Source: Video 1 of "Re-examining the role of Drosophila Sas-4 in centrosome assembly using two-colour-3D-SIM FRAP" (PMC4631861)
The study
The authors use living Drosophila syncytial embryos, which cycle rapidly between S- and M-phase without gap phases, to test whether proteins of the pericentriolar material (PCM, the material around the centrioles) are recruited to centrosomes from the cytosol together with the centriole protein Sas-4. They bleach tagged proteins at individual centrosomes and follow the return of fluorescence, which reports newly added molecules.

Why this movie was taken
It is a two-colour bleaching experiment in S-phase. Left panel: GFP-Cnn (a PCM protein, pUbq promoter). Right panel: Sas-4-mCherry (endogenous promoter) in the same field. Both are shown in greyscale. The mothers were mutant for endogenous cnn and sas-4. Spinning disk confocal, 60x objective; images are maximum projections of 5 slices 0.5 µm apart. Focussed 440 nm and 568 nm lasers bleach the centrosome at t = 0 s. The printed clock runs from -30 s (before bleaching) to 360 s; 14 frames, so about 30 s apart. No scale bar.

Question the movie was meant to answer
After bleaching in S-phase, does each protein's signal return at the centrosome, when, and with what position and shape over time compared with the other?

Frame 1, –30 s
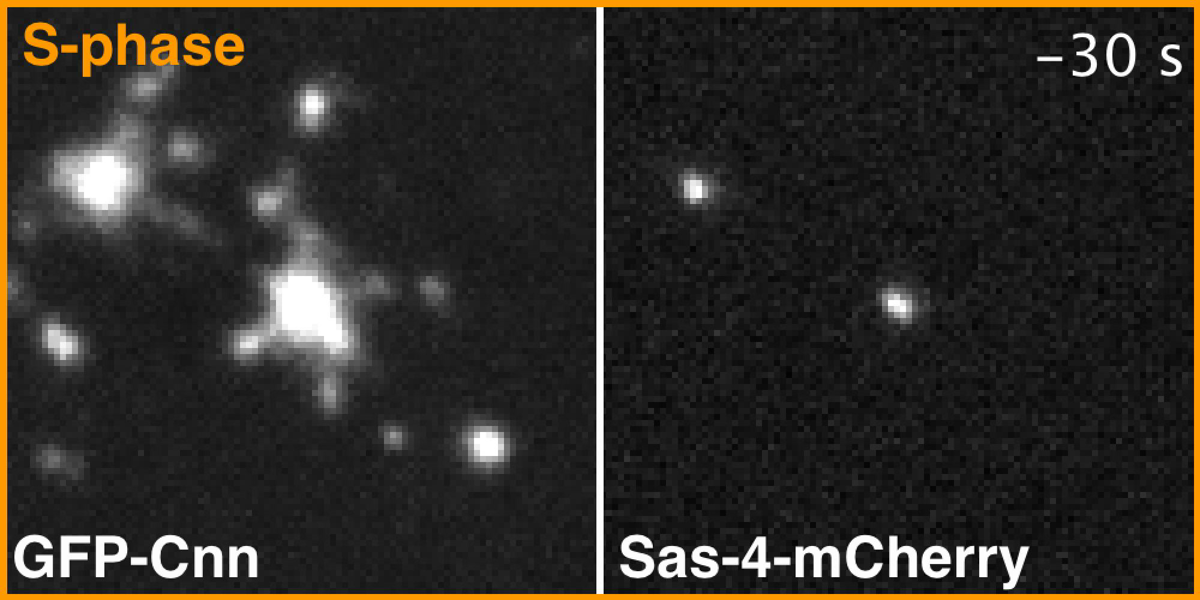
In the shared cytoplasm of this syncytial embryo, two centrosomes are in S-phase, each built on a centriole core that organises PCM around it. Sas-4 is a centriole protein needed for centriole assembly, and Sas-4-mCherry marks one compact spot per centrosome. Cnn forms much of the PCM scaffold, so GFP-Cnn fills a far wider, irregular body around each spot, with arms reaching outward.

Several Cnn particles lie away from the centrosomes with no detectable Sas-4. They are probably flares, PCM fragments which in these embryos are known to be shed from the scaffold and to move along microtubules. Once assembled, then, Cnn need not stay with Sas-4, but this says nothing yet about how either protein arrives.

Earlier work showed that Cnn is added close to the centrioles and then spreads outward, while new Sas-4 is incorporated as daughter centrioles assemble in S-phase. One model holds that cytosolic Sas-4 carries PCM proteins in as preformed complexes. Bleaching erases the resident signal, so whatever returns is newly added molecules. Joint delivery predicts linked recovery of the two proteins, whereas separate routes allow different timing and location. Both centrosomes are still unbleached, so this frame gives the baseline; the central one is probably the target, leaving its neighbour as a control.

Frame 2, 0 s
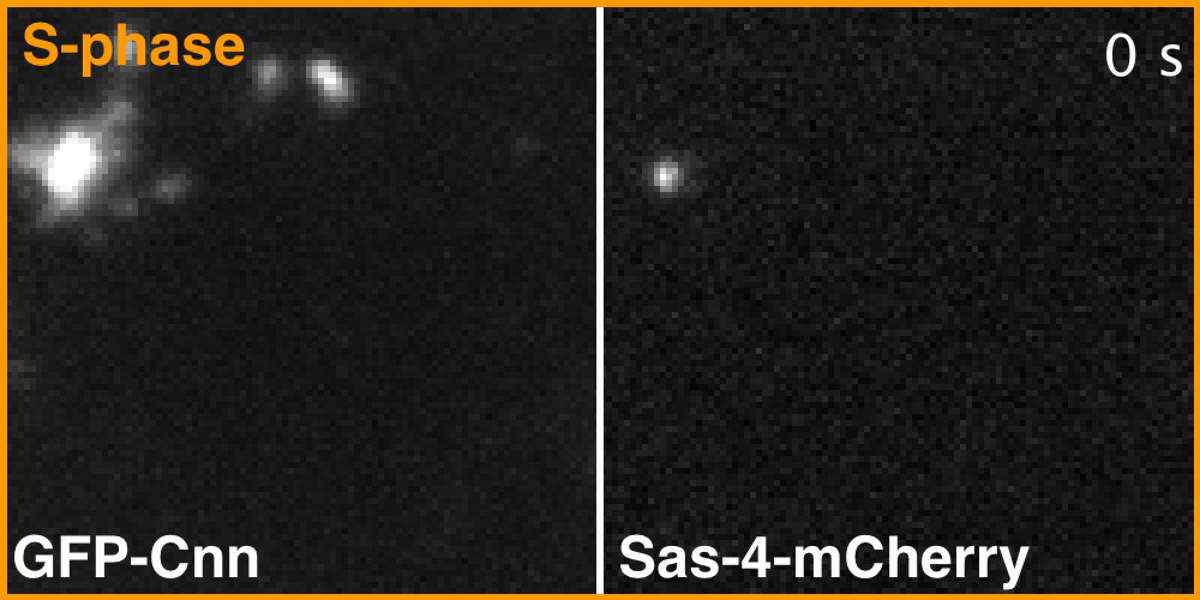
The central centrosome has lost its detectable Cnn and Sas-4 signals together, because the lasers have destroyed the fluorophores rather than because the centrosome has come apart. Its centrioles and PCM scaffold are presumably still there, dark, and able to incorporate fluorescent molecules from the cytosol. This confirms it as the target. The neighbour keeps both its Sas-4 spot and its Cnn body, so it is the control.

The Cnn flares around the target have vanished too, probably bleached in the same wide zone, although some could have moved out of the imaged slices. The diffuse Cnn haze in the cytoplasm has also dimmed, most of all near the target, so part of the soluble supply was probably bleached as well and must be replenished by diffusion. With few bright fragments left nearby, Cnn that reappears there is more likely to come from the cytosol than from old flares drifting back. The neighbour's Cnn arms have changed shape within 30 s and it has shifted slightly, which fits a scaffold remodelled by microtubules. Neither protein has visibly returned, so both start from near zero.

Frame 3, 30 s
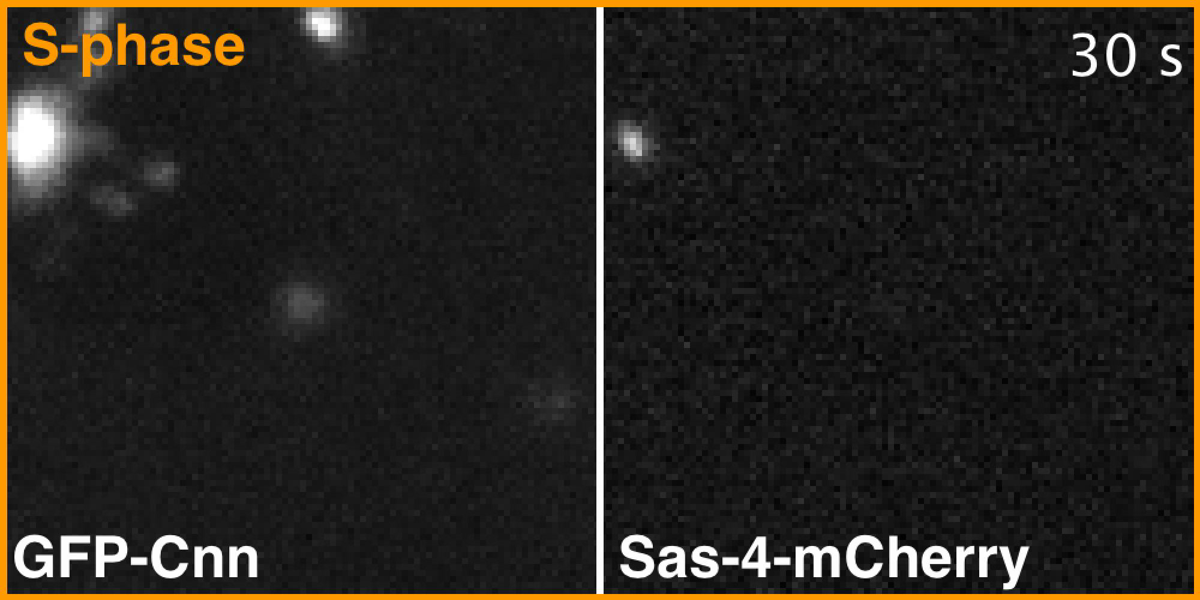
The bleached centrosome has probably begun adding new Cnn within 30 s: a faint, compact GFP-Cnn spot has appeared at about its former position. Sas-4-mCherry shows no spot that the eye can pick out, but a faint excess there, about 5% of its pre-bleach signal and close to the noise limit, hints that some has returned too. The Cnn spot is round and lacks the wide, armed outline of the original PCM body. That fits cytosolic Cnn joining the scaffold close to the centrioles, before it has had time to spread outward. A flare drifting in is possible, and only persistence and growth in place will exclude it.

Cnn is therefore the first to be clearly visible, but this does not show that it arrived first, since a small Sas-4 return is nearly hidden by its dimmer, noisier signal. The order so far says nothing firm about joint delivery.

A second, fainter Cnn spot farther from the target, also without Sas-4, is probably a flare entering the imaged slices. In the control centrosome, the Sas-4 spot and Cnn body have shifted together, so the whole organelle is moving through the cytoplasm.

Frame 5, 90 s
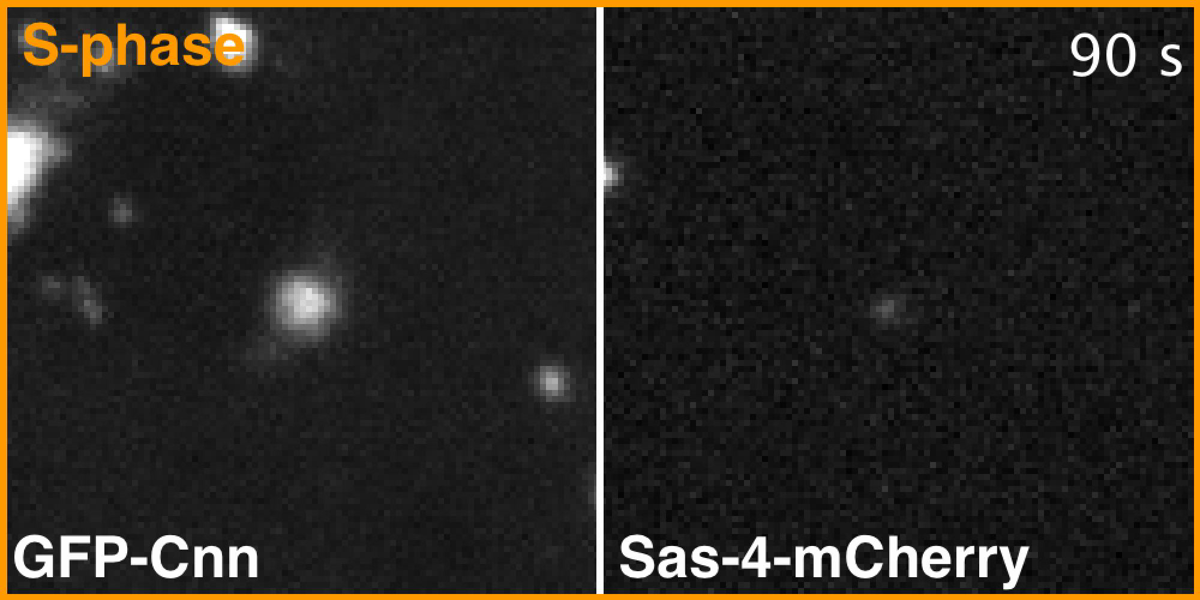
The bleached centrosome is adding new molecules of both proteins. Its GFP-Cnn spot has brightened steadily in place, which makes a passing flare unlikely and supports incorporation from the cytosol. Most new Cnn still forms a compact body, but a faint extension now reaches out on one side, probably the first of it being carried outward through the scaffold.

Sas-4-mCherry became a dim but definite spot at 60 s and by 90 s has reached roughly a quarter of its pre-bleach signal. Its climb is nearly linear and extrapolates back to within about 10 s of the bleach, so its later appearance probably reflects a dimmer signal rather than a real lag, and timing no longer separates the proteins. Position may tell more: new Sas-4 sits to one side of the Cnn peak. That would fit Sas-4 entering a growing daughter centriole while Cnn assembles around the mother. However, both centrosomes showed a smaller offset to that side before bleaching, so channel misalignment probably contributes.

Near the control, Cnn fragments without detectable Sas-4 have moved away from the main body, as expected for flares. The faint distant Cnn particle of 30 s was gone at 60 s, and the much brighter one now near its place is probably another flare, or the same one returning to the imaged slices.

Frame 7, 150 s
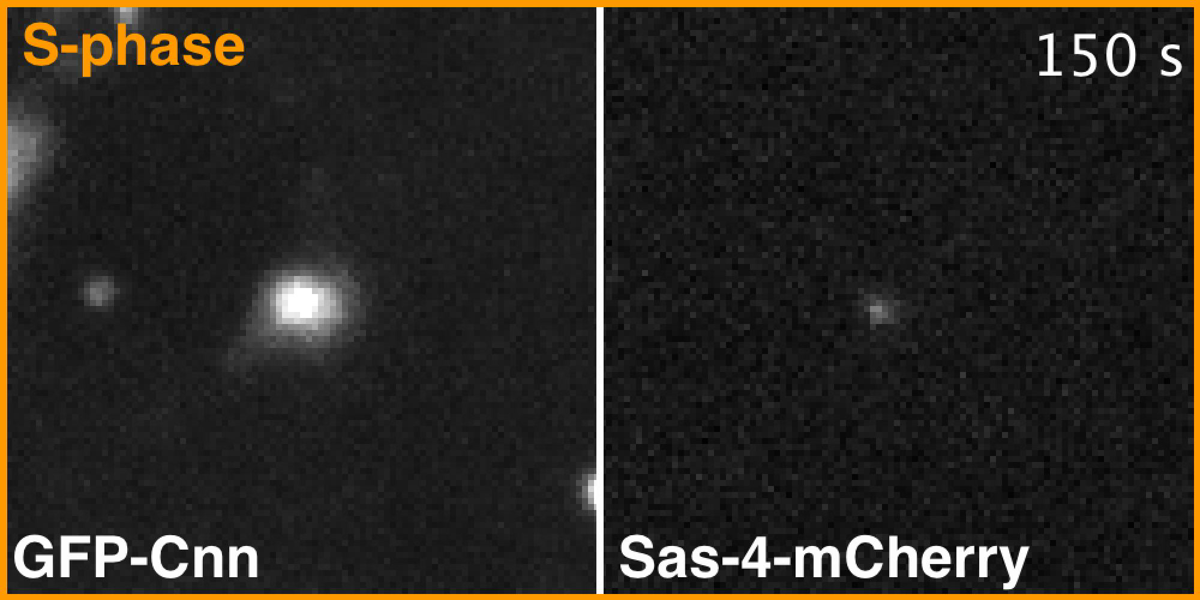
The bleached centrosome keeps incorporating new Cnn, and that Cnn is now building outward. Its core brightens through 120 s and 150 s, until the display clips at the centre. A dimmer halo has widened around it and the one-sided arm is clearer. A bright core with a weaker surround fits Cnn being added near the centrioles and moving out through the scaffold, probably with help from microtubules.

New Sas-4 remains one small spot, about half as bright again as at 90 s, with no detectable halo or arm. Cnn that spreads is therefore not visibly taking Sas-4 with it, as expected if Sas-4 stays in a growing centriole. Sas-4 still lies to the same side of the Cnn peak. Persistence makes noise unlikely. Channel misalignment probably explains part of the offset, since both centrosomes were offset that way before bleaching, but by about half as much or less.

The control centrosome has largely left the field, so it no longer serves as a reference. Several nearby flares have moved or disappeared, and none visibly joins the target.

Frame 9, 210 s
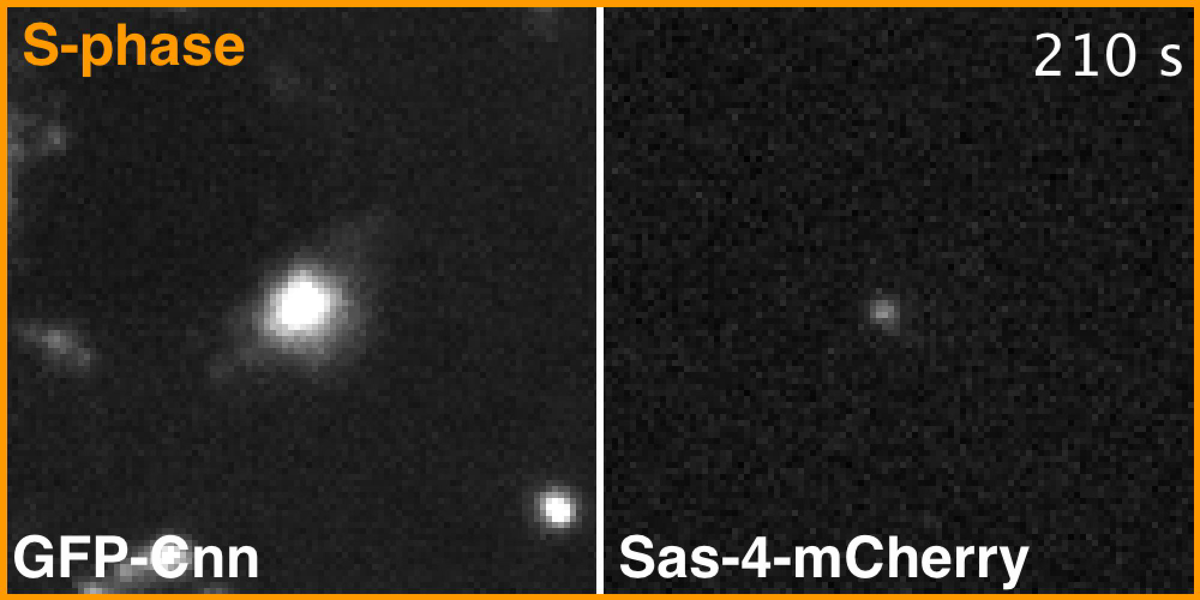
The recovering PCM is regaining some of the armed shape it had before bleaching, as newly added Cnn spreads away from the core. The Cnn core enlarges, though display clipping hides how much brighter its centre has become. A second extension appears at 180 s, opposite the first, and by 210 s reaches farther but is fainter. That fits outward flow through the scaffold, probably along microtubules, while fresh Cnn keeps joining near the centrioles.

New Sas-4 is slightly clearer but still one compact spot, offset to the same side of the Cnn peak and absent from both arms. The two proteins thus share a centrosome but not a distribution, as expected if Sas-4 is held in a growing centriole. Final location alone cannot exclude joint arrival followed by separation.

A bright, compact Cnn particle has moved into the field, then nearly stopped, without detectable Sas-4. An unbleached centrosome should show Sas-4, so this is probably a large flare. It remains well away from the target, so it does not explain the recovery.

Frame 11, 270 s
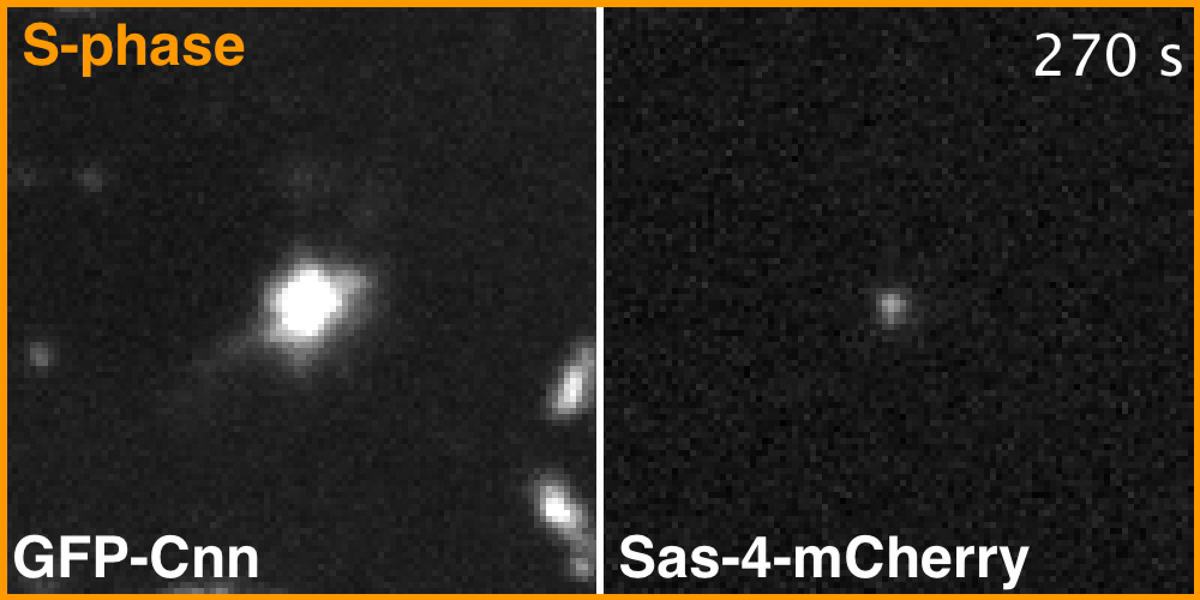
The bleached centrosome is still adding Cnn at its centre, and its outer scaffold is now probably turning over as well. The Cnn core grows through 240 s and 270 s, while the arms keep being remodelled. One becomes longer and thinner. The opposite one, long and faint at 210 s, is reduced to a short, brighter stub, with dim Cnn patches lying beyond the body. These patches may be flares newly shed from the arms. If so, recently added Cnn has already travelled from the core to the edge within minutes, although faint flares passing through are also possible.

Sas-4 rises by about a third between 210 s and 270 s, to at most about 60% of its pre-bleach signal, yet remains one small spot, still offset to the same side of the Cnn core and undetectable in the arms or patches. A growing signal that stays confined continues to fit Sas-4 being built into a centriole. In other embryos, centriolar Sas-4 likewise climbs through S-phase as daughters assemble [PMC4046630].

The bright particle far from the target has moved, and by 270 s two elongated Cnn bodies lie in that area, both without detectable Sas-4. They are probably large flares from a centrosome outside the field, arising by splitting or by a second one entering.

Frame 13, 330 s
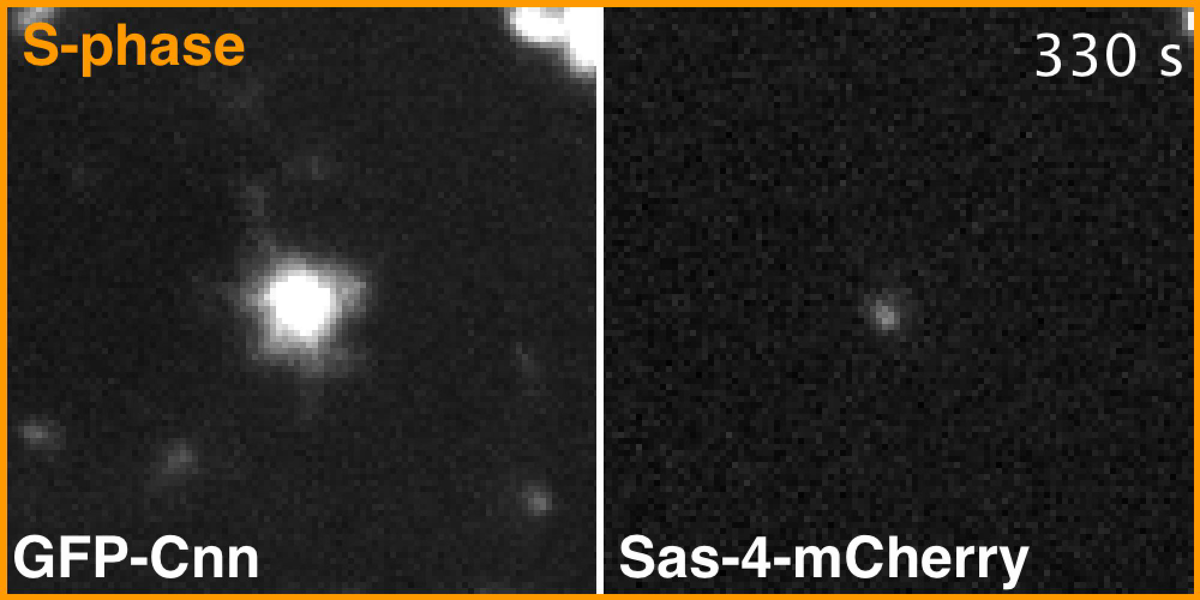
The bleached centrosome now appears to be shedding Cnn it added after the bleach. At 300 s its long arm reaches farther and bends. By 330 s the connection is gone, and a dim Cnn patch without detectable Sas-4 lies about where the arm's tip was. This strengthens the idea that new Cnn moves from the core to the edge and leaves as a flare, probably pulled along microtubules, although a passing flare could coincide. Fresh Cnn keeps the core bright, and several short arms now give the body a star-like outline.

Sas-4 holds its level to 300 s, then falls by about a quarter at 330 s, while the Cnn body does not shrink. It remains one compact spot on the same side of the core. Some recently added Sas-4 may be loosely held and now lost: elsewhere, an excess pool is recruited in S-phase and released as mitosis proceeds [PMC4046630]. A small focus shift or photobleaching could also cause the dip.

An unbleached centrosome has entered at the edge of the field, opposite where the control left, so it is probably a different one. Its Sas-4 is much brighter than the target's, so recovery there is only partial, as expected if most resident Sas-4 is stably held. The large flares have mostly left.

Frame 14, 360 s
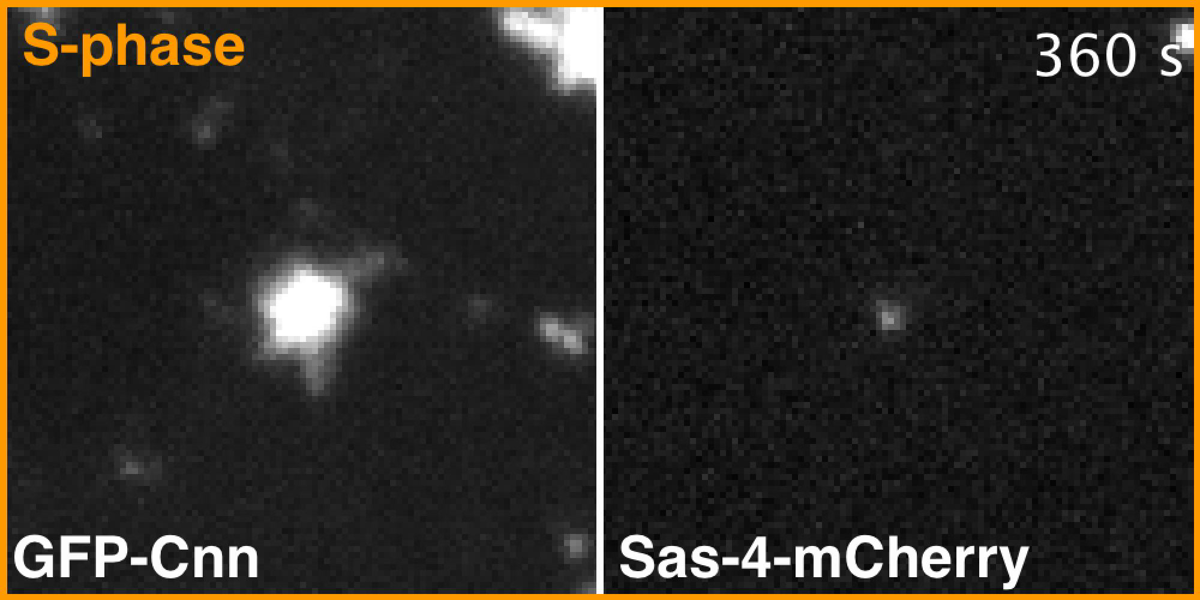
The bleached centrosome is still adding Cnn at its core and remodelling its outer scaffold. The Cnn core is slightly larger than at 330 s, one short arm has stretched into a longer, thinner extension, and another has narrowed to a point. The patch thought to have been shed from the long arm is no longer there. A Cnn patch now lies farther out on that side, as expected for a flare travelling away, but 30 s gaps prevent certain tracking. A paired Cnn particle without detectable Sas-4 has appeared well away from the target, probably a flare from elsewhere.

Sas-4 stays at the lower level reached at 330 s, at most about 45% of its pre-bleach signal: one compact spot, still offset, and far dimmer than in the unbleached centrosome moving farther into the field. Two successive low readings make the drop from 300 s less likely to be a one-frame flicker, but do not show whether Sas-4 left the centriole.

Over 360 s, Cnn became a spreading body while Sas-4 returned to one confined site. This favours separate sites of incorporation, with Sas-4 probably in a growing daughter centriole and Cnn around the mother, and argues against lasting joint complexes. Brief joint delivery remains possible, and locating each centriole needs super-resolution.

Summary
The centrosomes in this syncytial embryo carry a compact Sas-4 spot inside a wider, armed Cnn scaffold. Many Cnn particles lie away from centrosomes without detectable Sas-4, probably as flares shed from the scaffold. At 0 s the target lost both signals to bleaching, and the diffuse cytosolic Cnn around it dimmed, while its neighbour kept both. New Cnn was visible at the target by 30 s as a small round spot, which brightened in place. By 90–150 s it had a bright core, a dimmer halo and one arm. From 180 s it rebuilt several arms, and around 330 s probably shed a flare. This fits Cnn joining near the centrioles and moving outward, known from earlier work to depend on microtubules [PMC3988887]. Sas-4 was at most a trace at 30 s and a dim, definite spot at 60 s. It climbed to at most about 60% of its pre-bleach signal at 270–300 s, then fell by about a quarter and stayed there at 330–360 s. It remained a single compact spot, as expected if stable resident Sas-4 is supplemented mainly in a growing daughter centriole.

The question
Partly answered. Both signals return: Cnn clearly at 30 s, and Sas-4 clearly at 60 s, with a possible trace at 30 s. The early Sas-4 climb extrapolates back to within about 10 s of the bleach, so the movie gives no good evidence that Sas-4 starts later. Shape is the clearest difference: Cnn grows from a round spot (30 s) to a core with halo and arm (150 s) and then a star-like body (270–360 s), while Sas-4 remains one spot beside the Cnn peak. Different distributions argue against lasting joint complexes and favour separate incorporation sites. The movie cannot exclude brief joint delivery, assign either protein to mother or daughter, or give reliable rates, given one bleached centrosome, clipped Cnn and 30 s intervals.

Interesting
1. The recovered Sas-4 lies sideways from the Cnn peak at 60–360 s. Both unbleached centrosomes were already offset to the same side at –30 s, by about half as much. Channel misalignment therefore probably explains part of it, and only the extra could reflect a daughter centriole beside the mother. An asymmetric scaffold could contribute. Confidence is low. Multicolour beads and super-resolution with a mother-centriole marker would test it.

2. Sas-4 stops rising at 270–300 s and then falls, while the Cnn core still enlarges. Daughter centrioles stop growing in mid-to-late S-phase [PMC5881511], and Sas-4 plateaus before mitosis, then declines as an excess pool is lost [PMC4046630]. The fall might be an early sign of that, but the movie is still labelled S-phase, and focus drift or photobleaching could mimic it. Confidence is low. Measurements from many centrosomes, with unbleached ones followed alongside, would help.

3. Large Cnn particles persist across frames without detectable Sas-4, so scaffold may hold together away from centrioles. Confidence is high that they exist, but low on whether they add Cnn. Bleaching single flares would show whether they recover, and depolymerising microtubules would test what moves them.

